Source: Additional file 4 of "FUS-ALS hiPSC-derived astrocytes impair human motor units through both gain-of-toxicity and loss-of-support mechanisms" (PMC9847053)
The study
The authors make astrocytes from induced pluripotent stem cells of ALS patients with mutations in the FUS gene, compare them with CRISPR-corrected isogenic controls, and culture them with human motor neurons and muscle cells to test what the astrocytes do to these partners.

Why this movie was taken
It is part of the basic description of the astrocytes grown alone. These cells carry the heterozygous FUS P525L mutation, from a 17-year-old male patient; companion movies show the corrected P525P line and another mutant/control pair. Cells were replated at week 5 of maturation and filmed at week 6. They are loaded with the calcium dye Fluo-4 AM (green, brighter when calcium rises). No stimulus is described for this recording. Single field, confocal microscope, 10X objective. The methods state recordings of 90 s; the file has 78 frames, but the frame interval is not stated. No scale bar or clock is visible in the frames supplied.

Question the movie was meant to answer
Does calcium change over time in these unstimulated astrocytes, and if so, in which cells and by how much?

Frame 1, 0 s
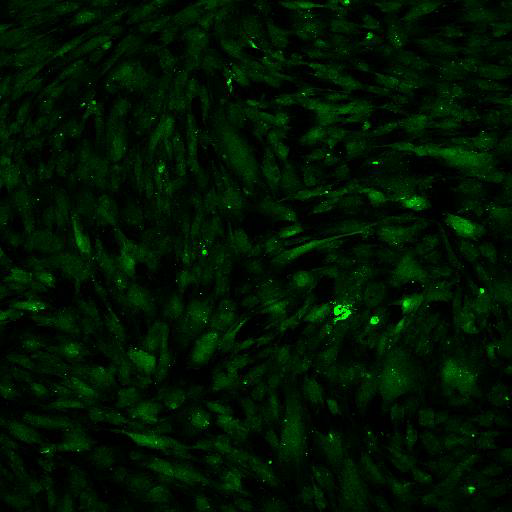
The culture is a confluent sheet of human astrocytes carrying FUS P525L, a mutation in the nuclear localisation signal that, in other work, leaves part of this RNA-binding protein in the cytoplasm. The cells are elongated or broad and flat, and they pack into locally aligned, swirling streams with neighbours in close contact.

Astrocytes fire few or no action potentials; they signal largely through calcium. In other astrocyte cultures, ATP or glutamate acting on G-protein-coupled receptors generates IP3, which opens ER stores; SERCA and plasma-membrane pumps then clear the calcium. Gap junctions and released ATP can pass the rise to neighbours. With no stimulus described here, any transient would have to arise from the cells themselves or from what they release.

At this moment most astrocytes show low, diffuse Fluo-4 signal, consistent with resting calcium, while a scattered minority are brighter across the soma. One frame cannot say whether those cells are mid-transient, hold higher resting calcium, or simply are thicker or took up more dye, because Fluo-4 is not ratiometric. The few intensely bright, compact or clumped bodies are probably dying cells or debris, and the fine puncta may be compartmentalised dye. Only change within the same cell will reveal activity.

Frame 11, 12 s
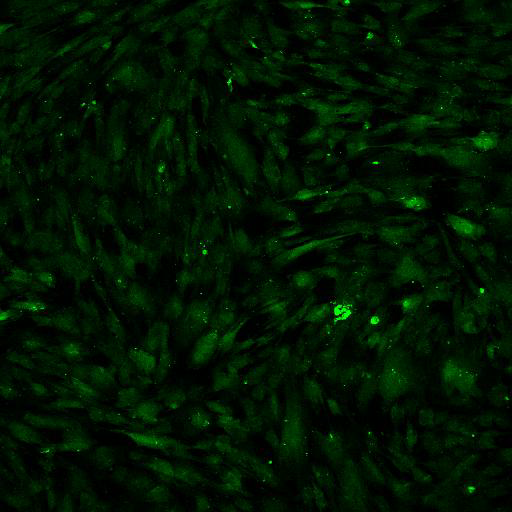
Individual astrocytes are changing their calcium without any described stimulus, and they do so out of step with one another. Beside the bright, steady cells on one flank of the swirl, a long flat astrocyte loses much of its diffuse Fluo-4 signal over about 12 s, while a compact cell close to it brightens across its soma, mostly in the last few seconds. Nearby, an elongated cell rises by about 6-8 s and stays raised as a neighbour fades. A few scattered cells elsewhere also dim.

So some cells that were bright at the start were probably already in the falling phase of a transient, with SERCA and plasma-membrane pumps clearing calcium. Several others stay bright, as do the compact bodies, which fits dye load, thickness or sustained calcium.

Most of the sheet is unchanged, and no wavefront crosses it. The paired rise and fall could reflect local ATP or gap-junction coupling, but independent store release fits equally well.

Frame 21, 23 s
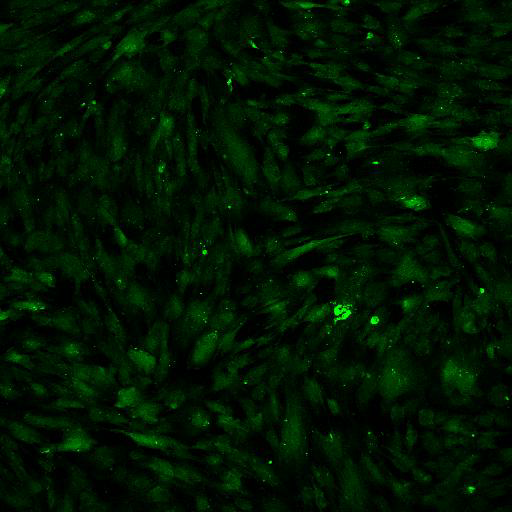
Calcium rises begin in further single astrocytes while earlier risers pass their peaks, so the spontaneous activity is staggered between cells rather than shared. In the lower part of the sheet, one astrocyte brightens abruptly from about 13 s, peaks near 20 s at roughly twice its earlier signal and is still raised at 23 s. A second, a few cells away, steepens only around 18-20 s and is still climbing. A broad cell in the upper stream rises from about 13 s, and a soma near the centre leaves its baseline at about 20 s.

On the bright flank, the compact cell that was rising peaks near 18 s, at more than three times its starting signal, and begins to fall. An elongated cell there, bright from the start, loses about a third of its signal, so its earlier brightness was at least partly raised calcium, not just dye load. Quick onsets followed by slower decline fit IP3-driven ER release followed by pump clearance, though calcium entry is not excluded.

The responders are scattered among quiet neighbours, with no advancing front, which favours cell-autonomous release over wave spread. Weak local coupling remains possible. The compact bodies and most of the sheet stay steady.

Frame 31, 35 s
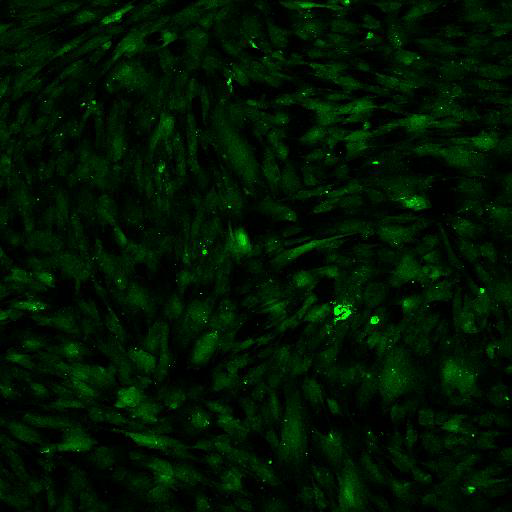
Calcium activity keeps changing hands: a new set of astrocytes rises as earlier ones return toward baseline. Near the centre of the sheet, the soma that had just left baseline at 23 s climbs steadily and about doubles its signal by 35 s. A rise spread over more than 10 s is slow enough to fit IP3-receptor release that builds through calcium-induced feedback, though the store itself is not visible. Beside it, signal starts to grow from about 27-28 s at the base of a tapering process and more than doubles there by 35 s, while its tip has barely changed. This is either calcium spreading within one astrocyte or recruitment of an overlapping neighbour; the cell border is not resolved. An elongated cell in the upper stream also rises, and one near the lower edge begins at about 31 s.

On the bright flank, the elongated astrocyte falls close to baseline and the compact one declines throughout, to about half its peak; pumping by SERCA and the plasma membrane would produce this. A lower-sheet cell also declines.

The long bright cell on the other side of the central soma does not respond, and the other new risers are far apart. Most activity therefore still looks cell-autonomous, with any coupling confined to close contacts.

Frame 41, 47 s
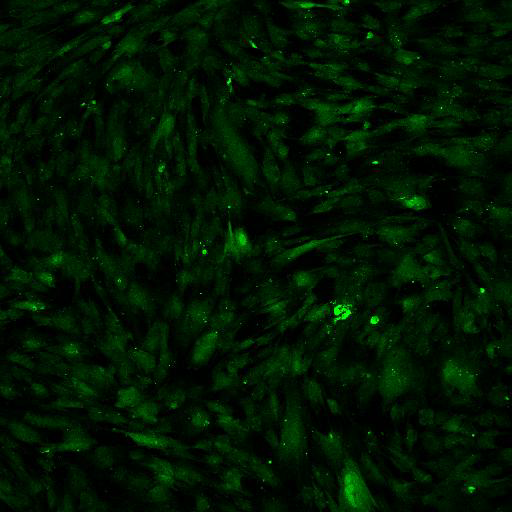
Two astrocytes carry their rises to a plateau or peak while others clear their calcium. The cell at the lower edge about doubles its signal between 35 and 47 s, until its broad body is among the brightest in the sheet, and from about 44 s the signal also starts to extend from the soma into its tapering end. A rise lasting over 10 s suggests continued release, probably through IP3 receptors and perhaps with store-operated entry, outpacing the pumps.

At the centre, the compact soma peaks near 38 s and stays bright, while the adjoining process fills to its tip by 42-43 s. Base before tip fits calcium travelling along the process, whether from this soma or within an overlapping neighbour.

A broad, band-like cell in the upper centre begins a faint rise in its narrower part from about 35 s, so not every response is large. The elongated astrocyte of the upper stream peaks near 39 s and has only begun to decline, whereas the compact cell on the bright flank nears baseline. A small cell at the opposite side rises abruptly from 42-43 s and more than triples its signal. Distant cells still act out of step, with no sheet-wide wave.

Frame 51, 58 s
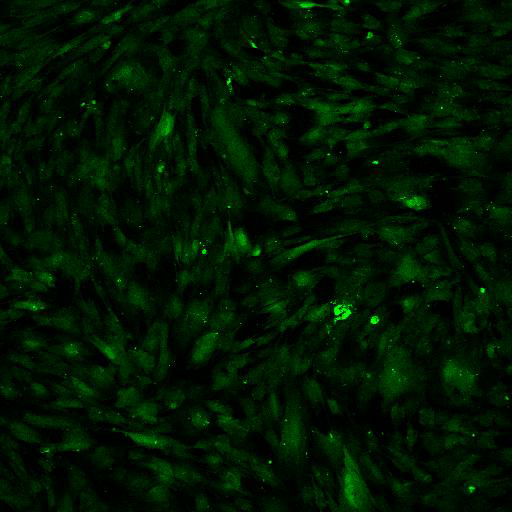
Calcium moves along individual astrocytes as well as turning on in new ones. In the lower-edge cell the soma is past its peak and dims, while its tapering process keeps brightening and about doubles its signal between 47 and 58 s. That order fits a slow spread of release along the cell, probably by calcium and IP3 diffusing to fresh receptors.

An elongated cell in the lower part of the sheet rises far faster: it leaves baseline near 48 s and peaks at 53 s at about five times its resting signal, its process rising with it. By 58 s it has lost only about a fifth of that rise, so clearance is much slower than onset. The balance of release or entry against pumping probably differs between cells, perhaps through different IP3 levels or store filling.

In the upper stream, an elongated astrocyte climbs from about 50 s and is still rising.

Around the central pair, which dims from about 53 s, two other responses appear. Slender profiles to one side brighten from about 48 s, and a small compact profile on the other increases about fourfold between 56 and 58 s, nearly 40 s after the first soma began. Local signalling through ATP or gap junctions could link them, but the lags are long and other neighbours stay quiet, so independent firing is equally possible.

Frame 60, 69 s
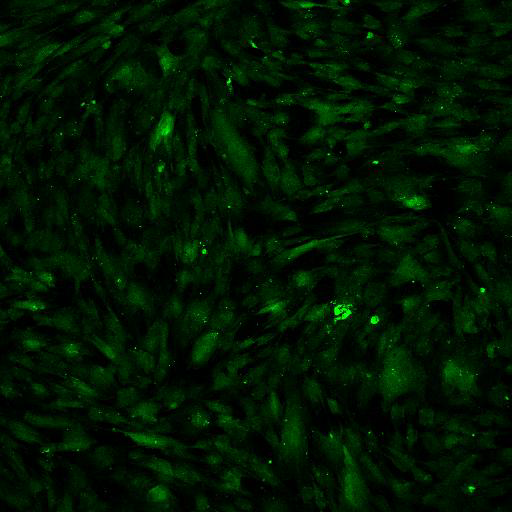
The central group clears its calcium while scattered astrocytes elsewhere take over. The first soma and the adjoining process, falling since about 53 s, and the compact profile, falling since about 60 s, all keep dimming but at 69 s still hold a fifth to a third of their rise. The compact profile loses half its rise in about 7 s, whereas the soma took over 20 s from its peak, so their clearance was not matched. Pumping into the ER and out of the cell is the likely cause. A cell next to this group climbs further to about 68 s, which leaves weak local signalling possible.

The soma of the lower-edge astrocyte falls below half after a rise of about 30 s, but its process peaks only at about 61-63 s, and a small rounded profile at the far tip then brightens several-fold. This soma-process-tip order is the best candidate here for calcium reaching a neighbour through contact, although the profile could be part of the same cell.

In the upper-left sheet, a small astrocyte brightens from about 60 s, peaks at 65 s and begins to fall. The larger cell below it, rising continuously since about 50 s, levels off near 69 s. Isolated cells near the lower edge, by the clumped bodies and on the opposite flank rise too, with no wavefront linking them, so activity remains mostly cell-autonomous.

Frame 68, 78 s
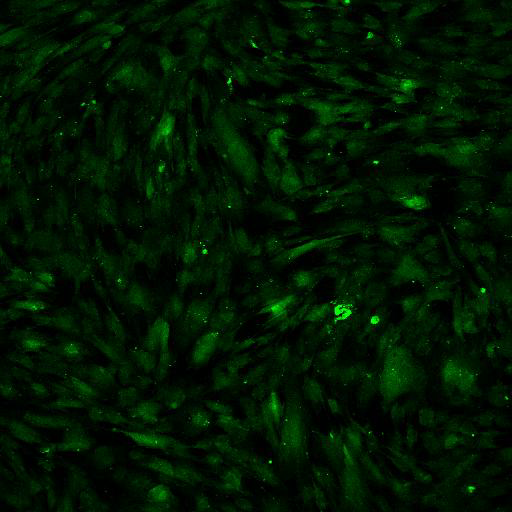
Spontaneous calcium activity continues, and again it is handed between individual astrocytes. A cell beside the clumped bodies near the centre gains Fluo-4 signal gradually through its soma, and its tapering process follows only from about 75 s, so calcium again appears to move from soma to process. An elongated lower-sheet astrocyte and one in the upper stream steepen from about 69-71 s, while a curved cell between them brightens mainly after 75 s. One side of a broad lower-left astrocyte doubles its signal within about 3 s, from 72 s, and holds it while the rest of that cell stays at rest, so release can begin locally within a cell. These staggered starts in separated cells fit local IP3-driven release better than a travelling wave.

The upper-left pair declines together, the brighter cell losing over a quarter of its rise. The soma of the lower-edge astrocyte is almost back to baseline, as pump clearance would produce, while the small profile at its tip is only now at its peak.

Up to now, a scattered minority of cells show transients of differing duration and size; most remain steady. Fluo-4 gives relative changes only, and this movie alone cannot attribute the activity to FUS P525L.

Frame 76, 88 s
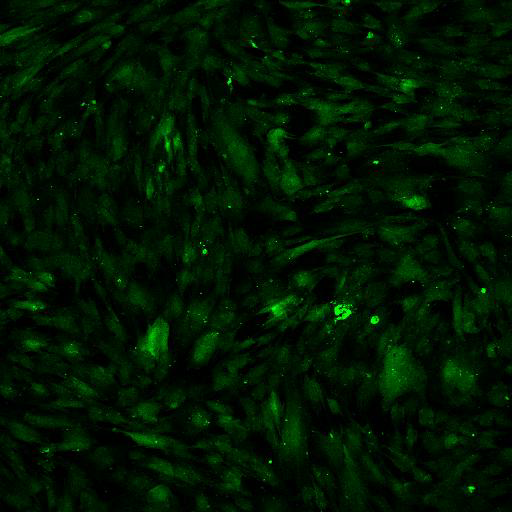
Astrocytes continue to start and extend calcium rises on their own. The clearest is the broad lower-left cell. Its signal is modest and mostly along the side that responded first until about 80 s, then advances across the cell, and at 84-88 s fills the opposite, lower side, which more than doubles and becomes the brightest part. Taking over 10 s to cross one cell fits release that recruits neighbouring IP3 receptors in turn, although an overlapping second cell cannot be excluded.

In the upper-left sheet, the larger astrocyte keeps dimming while two slender profiles against it brighten, one from about 80 s and the other from about 84 s. That order allows local ATP or gap-junction signalling, but coincidence or separate processes of one cell would look the same.

The cell beside the clumped bodies peaks near 84 s and stays raised, so its elevation is prolonged, whereas an elongated lower-sheet astrocyte starts to fade as its pumps clear calcium. A very broad, flat astrocyte in the lower right gains over a third in signal across this interval, without the abrupt onset of the others, which suggests slow entry or weak clearance. Most cells remain steady, and no wave crosses the sheet.

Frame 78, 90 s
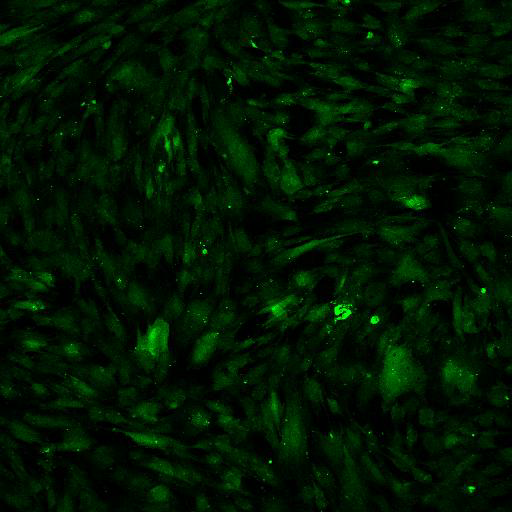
Calcium is still spreading through the broad lower-left astrocyte in these last 2 s. Its brightest part stays high while Fluo-4 signal grows along the flank away from it, dim at 88 s and clearly filled, with a ragged edge, by 90 s. This probably reflects diffusion plus IP3-receptor recruitment into a thinner part of the cell, but the border does not exclude an overlapping neighbour responding late. No clear decline has begun, so the duration of this transient is unknown.

In the upper-left group, one slender profile dims slightly, consistent with calcium clearance. The cell beside the clumped bodies stays raised, and most of the sheet is unchanged.

Over the 90 s, then, unstimulated astrocytes do change their calcium: scattered cells, mostly out of step, with complete transients lasting from about 12 to 50 s at half height, typically near 28 s, and no sheet-wide wave. Signal spreads slowly along some single cells. Sizes are only relative, and any role of FUS P525L needs the corrected line.

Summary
These FUS P525L astrocytes form a confluent, aligned sheet and raise and clear calcium without any described stimulus. Fluo-4 shows the rises but not their source. From other astrocyte work, IP3-driven ER release, perhaps sustained by calcium entry, is probable, with SERCA and plasma-membrane pumps restoring baseline.

By 12 s, one long flat astrocyte had dimmed while a nearby compact cell rose; that cell peaked at 18 s. A central soma rose from about 20 s, the adjoining process from about 28 s, filling to its tip by 42-43 s, and a compact profile joined at 56-58 s; soma and process fell from about 53 s and the profile from 60 s. A lower-edge soma stayed raised for about 30 s while its signal passed slowly into its process and then to a profile at the tip, which peaked near 78 s. Another cell rose fivefold in 5 s, from 48 s, then needed about 17 s to lose half of that. A broad lower-left astrocyte began on one side at 72 s and filled across by 90 s. Activity moved among scattered cells, and no wave crossed the sheet.

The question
Mostly answered. Calcium does change over time: the same astrocytes brighten and dim while their neighbours hold steady. The sheet neither drifts nor bleaches; its mean signal rises about 5%. About 77 scattered sites change strongly, with starts spread over the whole recording. Roughly an eighth of the cell-covered area at least doubles its signal, and about three quarters stays nearly constant. The lower-edge astrocyte, dim at 23 s, bright at 58 s and faded at 78 s, is a clear example.

By how much is answered only relatively. Responding sites typically reach about three times their own lowest signal, and up to about six times. Fluo-4 is not ratiometric and no background was subtracted, so calcium concentrations are unknown. Timings rest on the stated 90 s. In its companion movie, the corrected P525P line also shows scattered, asynchronous rises, over a smaller area; with one field each and different dye brightness, this does not establish a FUS effect.

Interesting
First, complete transients last from about 12 to 50 s at half height, typically 28 s, and usually rise faster than they fall. Cells may differ in IP3 level, store filling or maturity. I am confident of the range, not the cause. IP3-receptor or SERCA blockers and calcium-free medium would separate release, entry and clearance. Spontaneous transients also occur in other human iPSC astrocytes, where their duration depends on genotype and neuronal contact [PMC6610155].

Second, calcium spreads slowly within some cells and may hop locally. The lower-edge cell passes signal from soma to process to a tip profile over about 30 s, and the central group activates in sequence over nearly 40 s. In mechanically stimulated astrocyte cultures, gap junctions and ATP carry waves over about 200 micrometres within 24 s [PMC5640625]; nothing so broad appears here. Neighbouring sites did not start closer in time than shuffled ones, except the very closest, which may be parts of one cell. Confidence in cell-to-cell spread is low. Gap-junction blockers, apyrase and a membrane label would test it.

Third, a very broad, flat astrocyte in the lower right brightens gradually from about 40 s, accelerating after 80 s to more than twice its start. This suggests sustained entry or weak clearance, though early damage is possible. I am fairly sure of the rise, unsure of its meaning. Longer ratiometric recording with a store-operated-entry blocker and a viability dye would help.

